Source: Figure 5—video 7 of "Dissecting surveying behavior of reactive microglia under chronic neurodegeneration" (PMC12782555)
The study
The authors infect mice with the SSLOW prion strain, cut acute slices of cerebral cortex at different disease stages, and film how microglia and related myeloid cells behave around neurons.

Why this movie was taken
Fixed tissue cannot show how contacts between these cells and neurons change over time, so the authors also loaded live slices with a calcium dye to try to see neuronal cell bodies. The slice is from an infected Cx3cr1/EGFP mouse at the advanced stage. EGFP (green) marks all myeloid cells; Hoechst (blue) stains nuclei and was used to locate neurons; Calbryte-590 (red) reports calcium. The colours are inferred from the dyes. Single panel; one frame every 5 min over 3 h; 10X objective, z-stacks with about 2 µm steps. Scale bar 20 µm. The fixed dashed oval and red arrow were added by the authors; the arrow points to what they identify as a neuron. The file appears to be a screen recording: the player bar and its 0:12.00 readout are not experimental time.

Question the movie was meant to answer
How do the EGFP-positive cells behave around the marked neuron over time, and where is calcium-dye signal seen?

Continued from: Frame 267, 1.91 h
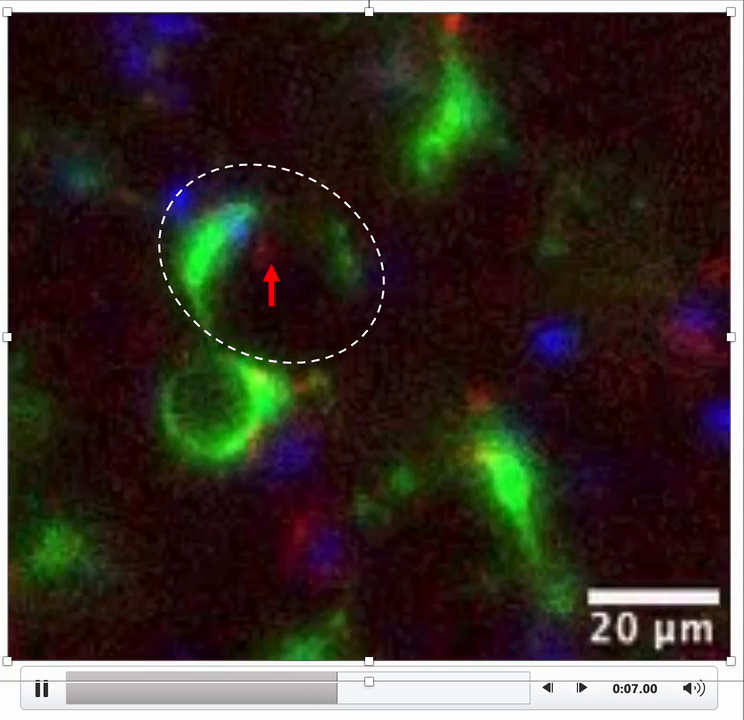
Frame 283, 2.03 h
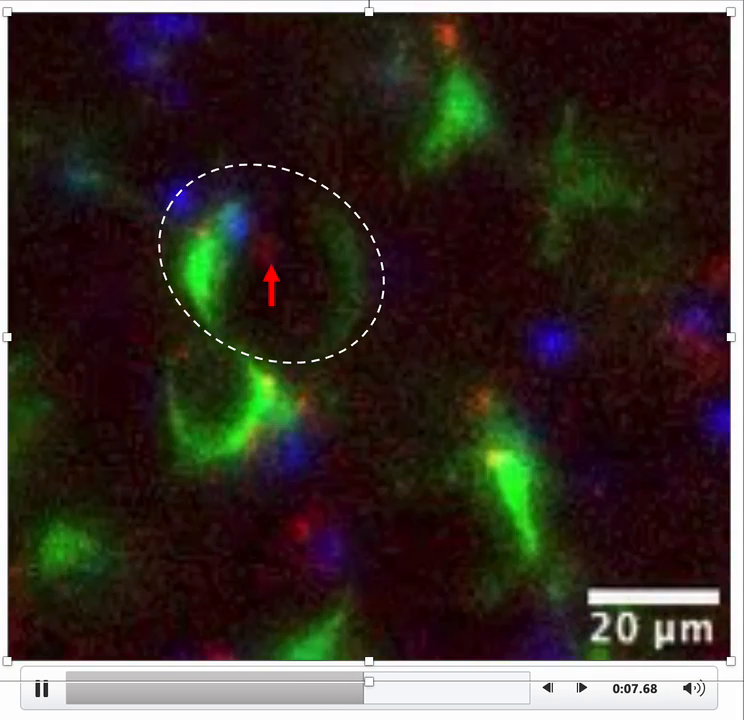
The lower cell is opening its enclosure. After roughly 40 min as a ring, its process loses the wall nearest the neuron at the first of two time points (about 10 min in all), and by the second it is a U-shaped cup whose outer arm has thinned. The lumen stays unlabelled. This weakens a sealed phagosome and better fits reversible wrapping, although the missing wall may have left the focal depth.

The side cell narrows its crescent by about 3 µm, mostly by drawing in its upper end, and partly uncovers the inner Hoechst nucleus. Its lower tail still reaches close to the cup-bearing cell. The far-border segment does the opposite, dimming as it lengthens by about 7 µm down the neuron's border, as a spreading, thinning process would. Coverage is therefore redistributed, with most of the lower border still open.

The lower-right neighbour loses its swollen tip and shortens by roughly 8 µm, so that extension was another brief probe. Its internal Calbryte spot sharpens, while the outer one stays put. Near the cell above, a dim EGFP profile first appears branched, then broadens, by spreading or by entering focus. The neuron shows no soma-wide Calbryte rise.

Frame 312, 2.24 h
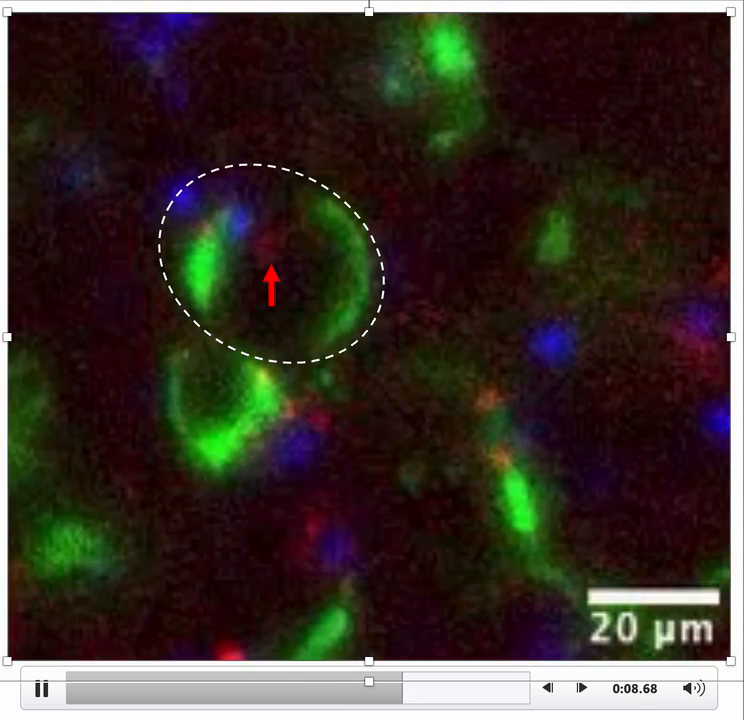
Myeloid coverage strengthens along the neuron's far border. Over three time points (about 15 min), the faint segment there brightens into a sharp crescent about 20 µm long, as if cytoplasm were filling an adherent process; a cell entering the focal depth could contribute. The compact side cell stays opposite, with no visible bridge, so two cells may be holding the neuron.

The lower cell closes its cup into a ring at the first time point, then loses the neuron-facing wall again as EGFP gathers at its base. My earlier reading of steady opening was too simple: this enclosure closes and reopens.

The lower-right neighbour sends out a thin, curved process of roughly 20 µm within one 5-min step, then largely loses it. Its EGFP-rich body slims and pulls off the internal Calbryte spot, which barely moves. The cell above shifts its main mass roughly 9 µm away from the neuron, reversing its approach. The neuron shows no soma-wide Calbryte rise.

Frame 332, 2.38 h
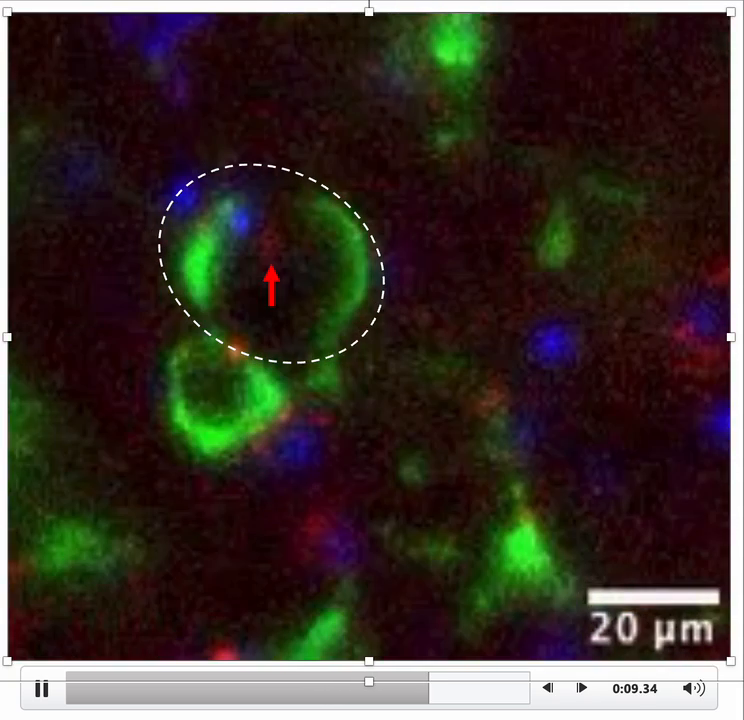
The myeloid cells keep hold of the neuron while a neighbour moves away. Over about 10 min (two time points), the far-border crescent sends a tail downward to a patch that appears beside the lower cell at the first time point. It is probably a process reaching around the lower border, though the patch could be another cell's. The side cell extends about 2 µm back up the border, still covering only part of the inner Hoechst nucleus.

The lower cell rebuilds its neuron-facing wall, thinly, around an unlabelled and slightly smaller lumen. A Calbryte spot now sits on that wall, possibly cargo carried along it.

The lower-right neighbour's body shifts about 7 µm away from the neuron, mostly in the first step. A beaded side process of roughly 20 µm appears and then largely fades, while the body broadens into a triangle with new extensions. Its bright internal Calbryte spot moves about 5 µm with it in the first step, at matching brightness, and stays at the trailing end. A dimmer spot remains at the old site, so most of this material probably travels inside the cell while some is left behind. The neuron shows no soma-wide Calbryte rise.

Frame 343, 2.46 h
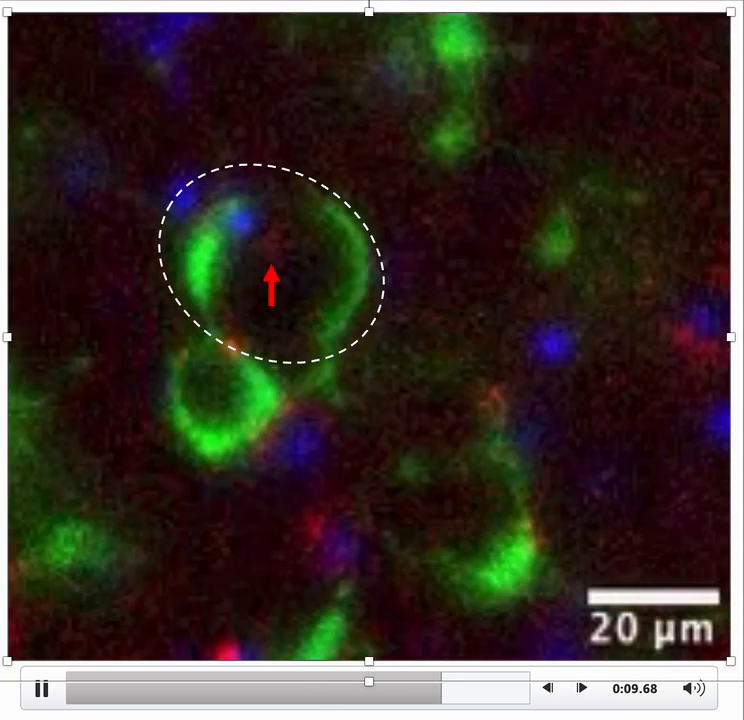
The lower-right neighbour, which is not touching the neuron, reshapes itself into a cup. In one 5-min time point its triangular body becomes a crescent and shifts roughly 3 µm sideways, keeping about the same distance from the neuron. A faint arm now curves up roughly 15 µm from it toward the outer Calbryte spot. The concave side faces an unlabelled space of about 15 µm, so the cell may be spreading around an unlabelled cell body, but one time point cannot separate this from a brief probe. A Calbryte spot stays where the arm meets the body.

Around the neuron, contact persists with finer changes. The far-border tail narrows into a strand that now appears to meet the lower cell, supporting a process passing around the lower border. The lower cell's neuron-facing wall dims again while its base stays bright, continuing its opening and closing. The cell above refills its lower patch into a compact swelling, probably as cytoplasm flows into that process. The neuron shows no soma-wide Calbryte rise.

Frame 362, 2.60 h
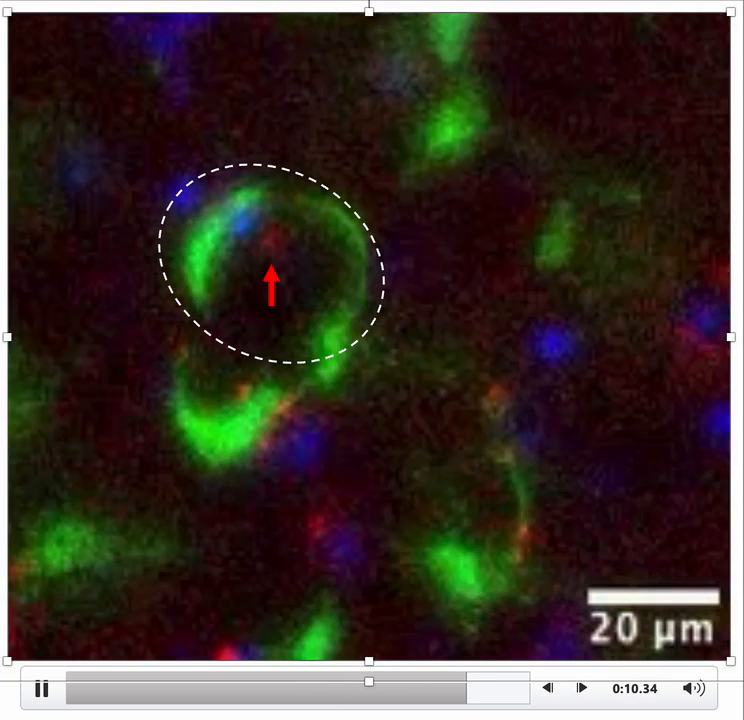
Myeloid coverage of the neuron becomes more complete over about 10 min (two time points). The side cell spreads along the upper border, and the thinning far-border crescent nearly meets it there in the second step. EGFP then gathers into a swelling at the crescent's lower end, as if cytoplasm drained from the arc, though another cell could have entered the focal depth. The adjoining lower border stays mostly open.

The lower cell keeps its ring through the first step, then opens into a cup. A Calbryte spot now sits roughly 7 µm inward, at the cup's base, as cargo pulled in with the retracting wall would; a different spot is possible.

The lower-right neighbour loses its cup in the first step as its body shifts roughly 7 µm sideways, so that shape was a brief probe. A thin EGFP strand and both Calbryte spots stay behind, perhaps on a trailing process. The cell above moves EGFP into its lower swelling, toward the neuron, mostly in the second step. The neuron shows no soma-wide Calbryte rise.

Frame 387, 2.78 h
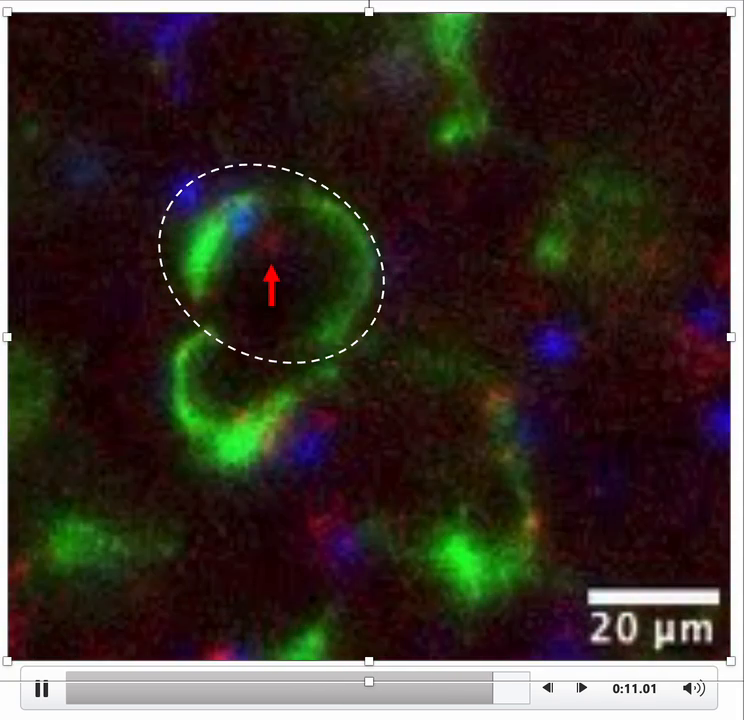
Myeloid cells keep both of their partial enclosures over about 10 min (two time points), shifting EGFP-filled cytoplasm along them. The far-border crescent's lower swelling first stretches toward the lower cell, then empties as the arc above it brightens and broadens. This favours cytoplasm moving along one process, rather than another cell entering focus. The side cell shortens along the upper border, so the near-closure there was brief and a narrow gap remains.

The lower cell rebuilds its ring from the outer side: that arm thickens and lengthens as the base dims, then thins into a hook curving toward the neuron's lower border. A Calbryte spot stays at the base, so wall regrowth has not carried it outward.

The lower-right neighbour's body spreads back to the strand it had left, supporting a trailing process; both Calbryte spots stay on it. The cell above loses most of its neuron-facing swelling in the second step, leaving a small tip on a thin neck. The neuron shows no soma-wide Calbryte rise.

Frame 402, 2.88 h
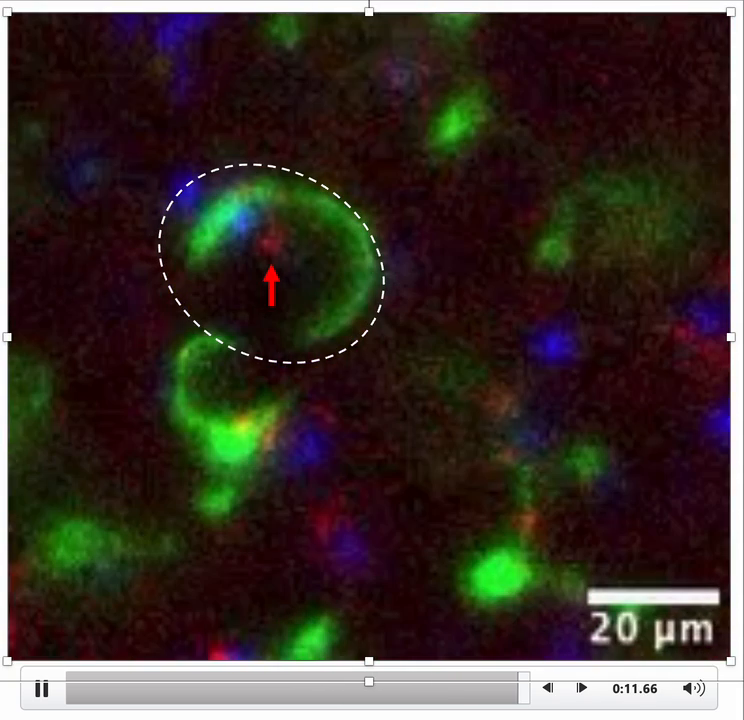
Myeloid coverage now closes across the neuron's upper border but opens at its side. Over about 10 min (two time points), the side cell draws up its lower end by roughly 5 µm and spreads along the top. In the second step it meets the far-border crescent in one nearly continuous arc, so coverage is relocated, not completed, and two cells could still be abutting.

The lower cell keeps its hook around the unlabelled lumen while pushing a lobe roughly 7 µm away from the neuron. The lobe rounds into a bulb, and the strand toward the far-border crescent is gone. One cell can thus hold an enclosure and probe elsewhere.

The lower-right neighbour becomes a wedge, then a compact oval, leaving both Calbryte spots on the fading strand. The cell above first loses its upper mass, then gains a compact neuron-facing body, suggesting cytoplasm or soma transfer, although focus could contribute.

The neuron's tiny Calbryte spot brightens, without a soma-wide rise.

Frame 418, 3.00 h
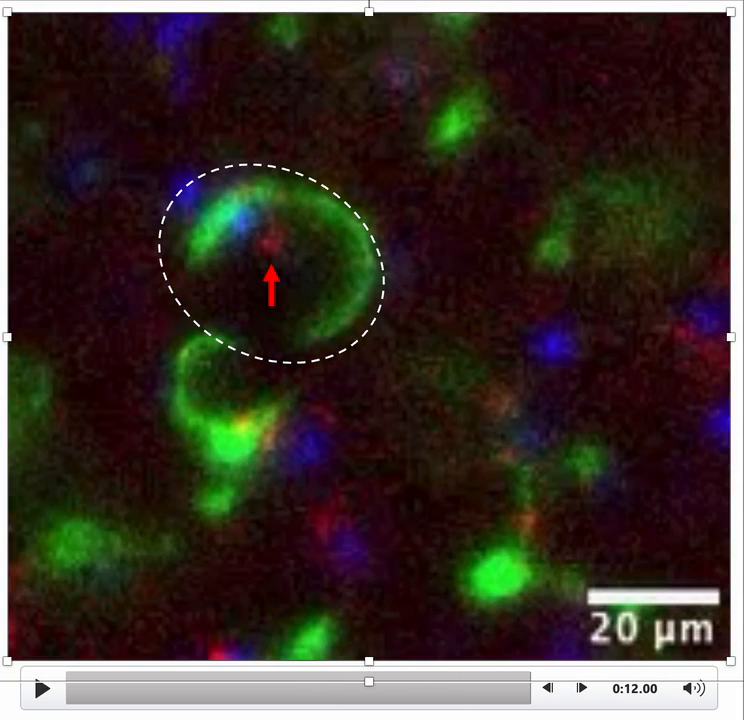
The tissue has lived through no visible new time: the recording reaches its end at 0:12.00 and holds its last time point, so every EGFP-positive cell, Hoechst nucleus and Calbryte spot is unchanged. This is not evidence that the myeloid cells have settled.

The final arrangement is still informative. Over about 3 h, EGFP-positive cells kept contact with the neuron's borders while the coverage itself was rebuilt within minutes, ending as an arc over the top and far side with much of the lower border open. Sustained but shifting partial wrapping therefore fits better than brief surveying touches or completed engulfment, although one cell or two abutting cells could form the arc, and depth is unresolved.

Calbryte stayed mainly in compact spots in or beside myeloid cells, as stored dye, lipofuscin or local calcium might. The neuron showed only a fluctuating tiny spot, so neither its activity nor its viability can be judged.

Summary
Reactive myeloid cells, probably mostly microglia, kept partial contact with the marked neuron while rebuilding that contact within minutes. Times are frame labels; early ones run about 15-20 min ahead of slice time. At 0.00 h, one compact cell lay beside the neuron and another below it. By 0.94 h the side cell had formed a curved process, which by 1.59 h arched over the top as a crescent. A far-border probe seen at 1.19 h was withdrawn by 1.30 h; later coverage there formed a sharp crescent by 2.24 h and lasted. The top arc broke at 1.91 h, nearly closed at 2.60 h, and was almost continuous by 2.88 h, leaving the side and most of the lower border open. The lower cell formed a ring from about 1.30 h, then repeatedly opened and rebuilt it. Actin-driven protrusion and cytoplasmic flow probably produced these changes. Calbryte stayed mainly in compact spots, without a soma-wide rise in the neuron.

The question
Partly answered. EGFP-positive cells remained beside the neuron for the whole recording, exchanging processes and spreading into crescents rather than making only brief touches (0.00, 0.94, 1.59, 2.38 and 2.88 h). The 3.00 h frame shows the held final state. Complete wrapping and engulfment are not shown, which fits fixed prion-infected brain, where most envelopment is partial and partially enveloped neurons lack apoptotic markers (PMC11601909). Depth is unresolved, and the arc may belong to one cell or two abutting cells. From about 1.80 h the crescent overlies an inner nucleus that could be the neuron's or a myeloid cell's.

Calbryte appears as compact spots in or beside myeloid cells and near other nuclei, plus a tiny fluctuating spot within the marked region (0.94, 1.59, 3.00 h). Sustained Calbryte bursts have been reported in highly mobile microglia from prion-infected mice (PMC13365027), but stored dye or lipofuscin could also look like these spots. Sampling every 5 min would miss most brief calcium transients, so neuronal activity and viability remain unknown.

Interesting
1. The lower cell kept a reopening ring around an unlabelled 10-15 µm space while extending a separate lobe at 2.88 h. It may be wrapping a second cell body or large debris. The ring is clear, its target is not. Higher-resolution 3D imaging with neuronal and membrane labels would test this.

2. Within the marked region, the inner nucleus and the tiny Calbryte spot shifted together by roughly 12 µm toward the upper arc between 0.00 and 3.00 h. Myeloid cells might push the neuron, but the outer nucleus, on the other side of the crescent, moved about 10 µm the same way. Nuclei below moved about 10-12 µm in other directions, while one to the right moved only about 2 µm. Uneven slice deformation is therefore more likely. Tracking fiducial beads and nuclei, with actin inhibition, could separate these.

3. The lower-right neighbour moved roughly 17 µm overall. One bright Calbryte spot first travelled with its body (2.31-2.38 h), then stayed on a trailing strand as the body slid away (2.60 h); an outer spot hardly moved. Cargo inside a thin process would fit the first, and external debris the second. Membrane, lysosome and autofluorescence controls would distinguish these.

